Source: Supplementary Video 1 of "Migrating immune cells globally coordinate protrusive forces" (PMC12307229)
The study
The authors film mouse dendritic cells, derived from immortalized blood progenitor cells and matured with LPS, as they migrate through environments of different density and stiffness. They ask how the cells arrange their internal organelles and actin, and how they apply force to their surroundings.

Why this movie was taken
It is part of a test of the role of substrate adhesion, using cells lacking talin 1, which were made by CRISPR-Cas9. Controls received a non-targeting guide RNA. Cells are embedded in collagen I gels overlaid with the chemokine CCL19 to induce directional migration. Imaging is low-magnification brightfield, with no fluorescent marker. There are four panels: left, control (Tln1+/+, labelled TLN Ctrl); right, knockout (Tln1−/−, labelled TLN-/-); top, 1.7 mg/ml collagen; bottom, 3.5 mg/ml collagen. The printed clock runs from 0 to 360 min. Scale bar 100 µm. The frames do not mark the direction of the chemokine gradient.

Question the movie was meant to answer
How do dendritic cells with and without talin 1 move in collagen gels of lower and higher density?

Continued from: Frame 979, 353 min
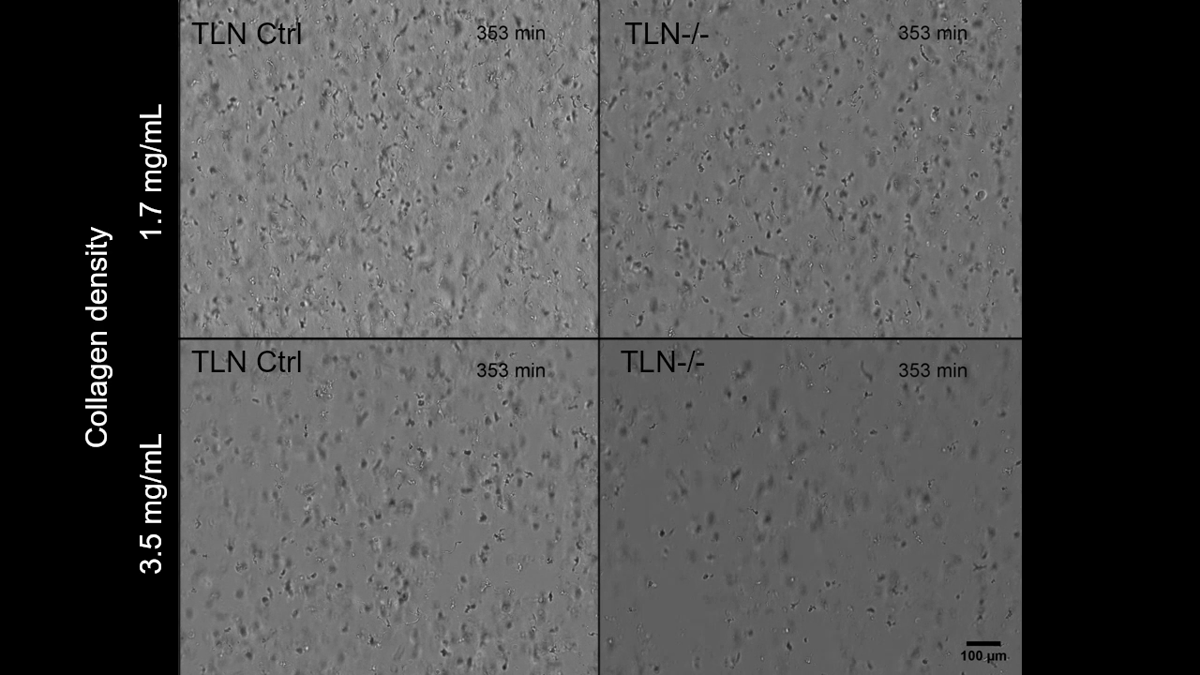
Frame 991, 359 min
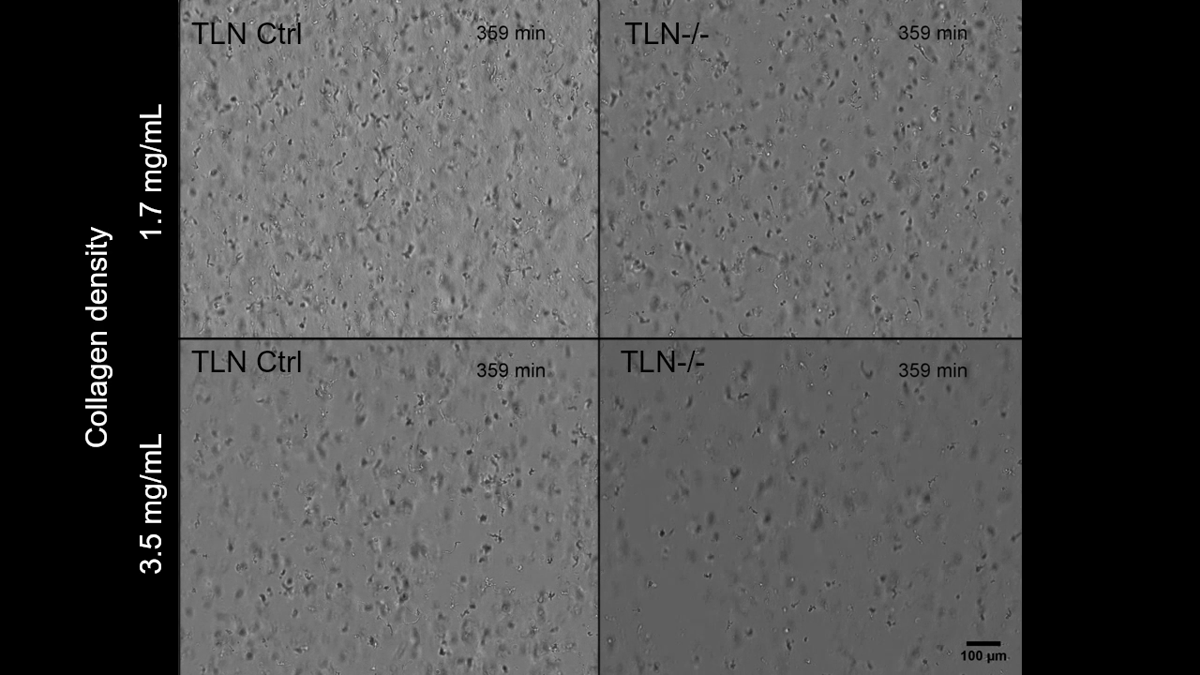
Control cells in the loose gel are still remodelling within minutes as the recording ends. The grainy, looping form in the upper middle of their field tightens into a more compact, forked one by about 357 minutes, and just above it dark bodies line up in a short, branched chain. Actin-driven fronts and myosin-driven retraction probably keep reshaping these contacts, whereas the site itself stays occupied. Loose-gel knockouts keep their thin sideways form, so talin-deficient cells can also sustain long processes.

Overall advance is slow by now, about 0.4 to 0.5 µm/min in the loose gel and 0.1 to 0.15 in the dense gel, with little between the genotypes. At those rates an average cell shifts by only about 3 µm or less in six minutes. The stillness of several dense-gel knockouts, including the dark one high in the field, therefore means little on its own, and a branched dense-gel control right of centre and the grainy group near the top stay put as well. Talin loss spares protrusion at both densities and has not singled these cells out for arrest.

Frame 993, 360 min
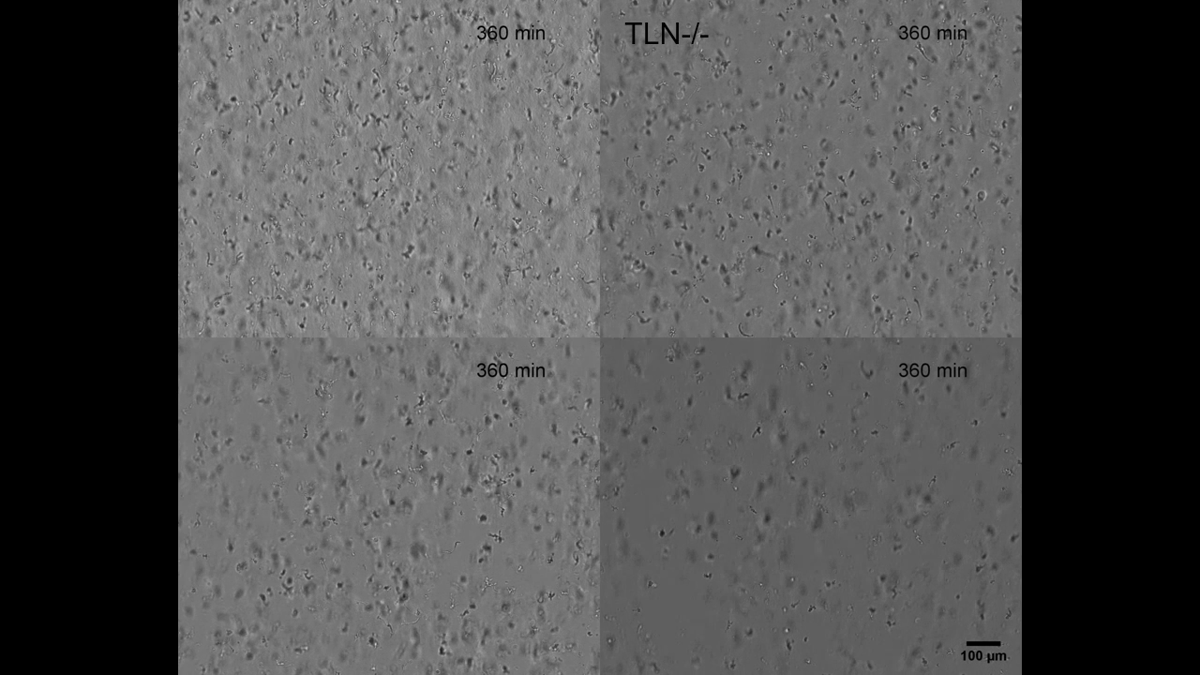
Dendritic cells of both genotypes keep their shapes and places over this last minute, at both collagen densities. The forked control cells in the loose gel, the thin sideways talin-deficient form in the matching gel, the branched dense-gel control and the dark talin-deficient cell high in the dense gel all persist. Even the fastest cells here cover only a few micrometres per minute, so the stillness says nothing about arrest.

Over the six hours, cells in all four gels travelled the same way, toward the upper edge of their fields, so directed migration does not need the talin link between integrins and actin. Knockouts averaged about 0.7 µm/min in the loose gel against 0.8 for controls, and both about 0.3 in the dense gel. Doubling the collagen density cost both genotypes more than half their advance, probably because smaller pores hold up the nucleus. Some cells of each genotype stayed in place for an hour or more while changing shape, which fits confinement better than lost adhesion.

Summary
Mature dendritic cells cross collagen by pushing actin-rich fronts into pores and using myosin II to bring the body and nucleus after them, with CCL19 biasing direction. Talin 1 would add integrin grip. Loose-gel cells of both genotypes lengthened along a common axis by 13 min and dense-gel knockouts became elongated or forked by 32 min. All four populations then travelled along that axis toward the same end, the upper edge of each field, while stationary debris showed no drift. Of the clearly moving cells, about 90% (loose gel) or more than 80% (dense gel) went that way.

The advance sped up over the first hour or so, was highest between about 85 and 195 min (near 1 µm/min in the loose gel, 0.4 in the dense), and fell by the end to about 0.4–0.5 and 0.1–0.15. Loose-gel controls also gathered and separated, for example linking by 166–169 min, parting by 175 and looping together from 182 to 228. In the dense gel some cells of both genotypes reshaped without leaving their places.

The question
The movie largely answers this. Dendritic cells without talin 1 migrate in the same direction as controls and at nearly the same rate. Average advance was 0.77 µm/min for controls and 0.70 for knockouts in the loose gel, and 0.27 and 0.29 in the dense gel. Knockouts were slightly ahead in the loose gel during the first hour and slightly behind later, so no steady defect appears. Collagen density matters far more: 3.5 mg/ml cuts advance by well over half in both genotypes, probably because narrower pores delay the nucleus. Other work likewise finds that dendritic cells compensate for lost integrin adhesion in 3D (PMC10232366). Controls were somewhat more slender in the loose gel, but knockouts were the more slender in the dense gel, so shape shows no consistent talin effect. Limits: there is one field per condition, few cells can be followed in the dense knockout gel, cells leave focus, and the gradient is unmarked, so CCL19 guidance is inferred from the shared direction. A wild-type field in 1.7 mg/ml collagen from the same study advanced the same way at about 2 µm/min, so preparations differ by more than these genotypes do. Replicate gels are needed to exclude a small effect.

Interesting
First, advance rose and then fell in all four gels. The CCL19 gradient may build and later flatten; in another collagen assay it took two to three hours to settle (PMC9234131). Cells may also tire, or the fastest may leave the field first. Confidence in the time course is high, in its cause low. Imaging labelled CCL19, or adding it again at 200 min, would test this.

Second, loose-gel controls gathered repeatedly at one place, at about 166–228, 299 and 335–360 min, while another gathering at 257 min formed about 200 µm away. A lasting junction of pores or fibres might delay passing cells, or a few resident cells might attract others. Confidence in recurrence is moderate; in its cause, low. Imaging fibres by reflection alongside sparsely labelled cells would separate these ideas.

Third, some cells stayed put for an hour or more amid moving neighbours, such as a dense-gel knockout left of centre that kept its place from about 175 to 360 min while extending and withdrawing processes. Among cells followed for at least an hour, about 4% in the loose gel and 14–19% in the dense gel ended within 10 µm of where they began, with similar shares in both genotypes. A nucleus caught at a pore, poor health or a local dead end could each explain it. Labelling nuclei and fibres together would show which.

